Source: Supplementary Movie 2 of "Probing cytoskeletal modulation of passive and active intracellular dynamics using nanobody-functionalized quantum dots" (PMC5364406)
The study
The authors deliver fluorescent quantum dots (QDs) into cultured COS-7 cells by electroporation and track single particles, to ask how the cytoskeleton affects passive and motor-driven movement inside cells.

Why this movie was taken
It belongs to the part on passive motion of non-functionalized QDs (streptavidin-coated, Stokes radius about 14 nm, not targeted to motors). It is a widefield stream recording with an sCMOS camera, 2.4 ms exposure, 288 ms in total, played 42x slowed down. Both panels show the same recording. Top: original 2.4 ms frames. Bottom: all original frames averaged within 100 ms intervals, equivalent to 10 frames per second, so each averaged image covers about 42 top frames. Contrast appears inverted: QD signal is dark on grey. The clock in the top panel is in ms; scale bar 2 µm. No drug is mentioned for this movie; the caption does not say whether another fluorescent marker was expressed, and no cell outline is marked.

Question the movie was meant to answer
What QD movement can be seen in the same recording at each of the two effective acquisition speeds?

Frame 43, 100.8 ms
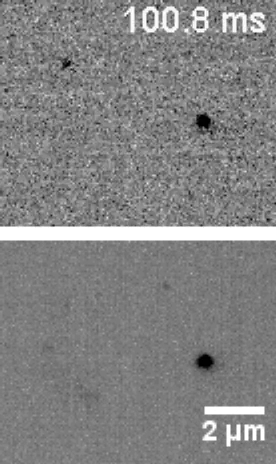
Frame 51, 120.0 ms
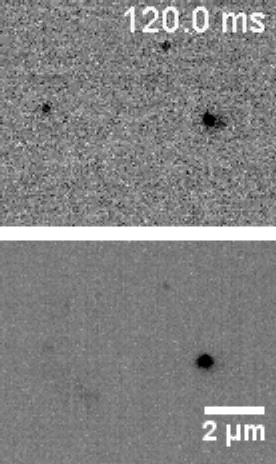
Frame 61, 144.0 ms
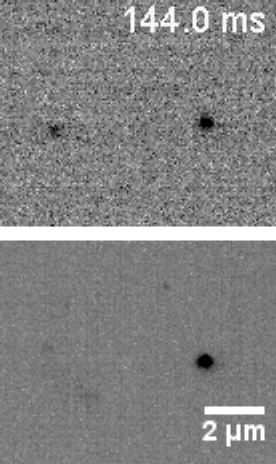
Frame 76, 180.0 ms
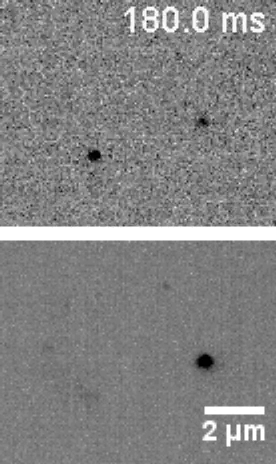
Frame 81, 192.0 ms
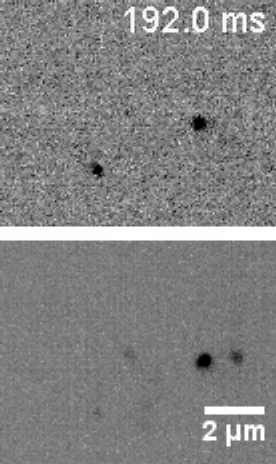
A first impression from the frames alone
A nearly freely diffusing QD stays visible for about 150 ms, suggesting a cytoplasmic layer only about a micrometre thick. Seen: a mobile signal is detectable through most exposures from 93.6 to about 250 ms while moving several micrometres sideways. It is sometimes dim or diffuse but repeatedly recovers a compact shape (180, 192, 204, 242.4 ms). Known: at 10 µm²/s, unrestricted axial diffusion would give about 1.7 µm rms displacement in 150 ms, more than the usual sharp depth of high-aperture widefield imaging. Inference: if this is one particle, upper and lower boundaries probably keep returning it to focus, as in the flat periphery of a COS-7 cell. This would argue against the summary's alternative that the mobile QD is in open medium, and would make motion quasi-two-dimensional. It is weaker if several particles are linked, as the notes suspect at 208.8-211.2 and 237.6-240 ms. The 93.6-208.8 ms part alone still lasts about 115 ms.

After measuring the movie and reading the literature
Fast quantum dot stays visible unusually long
One tiny fluorescent particle moving almost as freely as in water stayed visible without a break for about 118 ms, which could mean that a thin part of the cell kept it near focus, but its dropouts and final disappearance leave the layer's thickness undecided, and quasi-flat motion of this kind was already known.

What this movie cannot give comes first: it has no depth measurement, focus height, cell marker or stated temperature, and the one further test I could run went against a very thin layer.

A nearly freely diffusing quantum dot should leave the shallow focus of a high-aperture objective within a few frames. The first reader saw one that did not, and proposed a cytoplasmic layer about a micrometre thick.

Seen: a mobile spot is detected in 60 of 60 frames, 40-99, above anything in empty areas. It is one particle only as far as frame 88; the next step, 1.33 µm, is very improbable even at D=24. That leaves 49 of 49 frames, about 118 ms, for 1 of 4 fast segments in 1 movie. It diffuses at about 15 µm²/s without slowing.

Inferred: in simulations with textbook optics, such a run is common in a 0.5 µm layer, occasional in 1 µm, and occurs in 2% or fewer cases in thicker or one-sided space. Taken alone, this favours boundaries near focus. But the particle, if it is the same one, is also missed in 7 frames between 19 and 106 and disappears for good about 1.3 µm inside the panel. Layers of 0.75 µm or less almost never lose it for the last 15 frames (0.7% or less), a 1 µm layer at most 1.5%, and thicker or one-sided space about 10%. The two tests pull apart. Blinking would reconcile them with a thin layer, and the dominant dot does go dark in frames 112-115, but blinking of this track is untested. Doubling the assumed depth of field also weakens the run-length argument, and the track was chosen for being long. Hence both thickness and a two-sided boundary stay undecided.

Nor is open medium excluded by speed: D equals that expected in water at 20 C and is below that at 37 C. Washing and the caption favour the cytoplasm.

The source paper already says the dots were in the lamella, shows cells tapering to thin edges and plots a 156 ms fast track (Fig. 1b,c), also in Movie 1, and treats motion as two-dimensional. It does not, in what I read, derive thickness from visibility. Elsewhere, 3D tracking of similar dots measured keratocyte lamellipodia of 0.23-0.56 µm and described quasi-2D diffusion (PMC10449835); loss from focus is already modelled (PMC5809147).

Verdict: a real observation on one track, an ordinary explanation and an undetermined thickness. Many tracks with a measured depth of field, or 3D tracking with a membrane marker, would decide it.

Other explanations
(a) Several QDs linked into one track: about 60% for the full 93.6-250 ms claim (jumps at 88-89 and 100-101); about 15% for frames 40-88 (largest step 0.92 µm, 3.6e-3 at D=15). Treating frames 19-106 as one particle, as a check does, is itself uncertain.
(b) Thicker cell (2-3 µm or more) or one nearby wall, plus choosing the longest of 4 segments: about 30%. For: explains the dropouts and final loss without blinking, and is allowed by a deeper detection range. Against: long runs are rare at nominal optics (0.02 or less averaged).
(c) QD in open medium: about 10%. For: D about 15 matches this QD in water at 20 C (14.9; authors' own water value, measured at 20 C, about 16.6 read by eye in Fig. S1a) and lies above their mean cytoplasmic 10.1; the methods passage read gives no temperature for these recordings. Against: 22.9 expected at 37 C, cells washed three times, caption says intracellular.
(d) Noise or repeated frames: under 1%.

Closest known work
Nearest opened: PMC10449835 (passages): about 30 nm PEG-QDs in fish keratocytes; 3D tracking gives lamellipodium thickness 234 ± 79 nm, up to 556 ± 170 nm when swollen, and the diffusion is described as confined in a quasi-2D flat lamellipodium. Same: cytosolic QDs in a thin layer. Differs: fish cells, z measured from defocus rings. Its reference 53, Jiang et al. 2020, 'Quasi-two-dimensional diffusion in adherent cells revealed by three-dimensional single quantum dot tracking', seen as title only. Left as new: only using unbroken visibility in a 2D movie as a height gauge in COS-7, which this movie does not validate.
PMC5809147, Spot-On (passages): models fast particles leaving a 0.7-1 µm axial window; used to correct populations, not to measure cell height.
PMC9451534 (passages): defocalization often leaves tracks of 3-4 frames.
PMC4630642 (passages): 3D QD tracking by defocus pattern.
PMC5940692 (passages): intracellular QD states at slow frame rate.

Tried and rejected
My first reading (thin layer, 70%) was lowered after the missing test of dropouts and final loss was run. Gaussian width as a depth ruler: intensities are clipped and faint fits biased. Integrated signal as identity test: varies more than twofold within frames 40-88. Re-tracking Movie 1: first locked on the scale bar, then gave 23 of 65 steps above 1 µm, so only the authors' overlay is used. The first simulation sampled few focus heights and its print was truncated; at D=10 and the highest SNR even unbounded space gave 0.021.

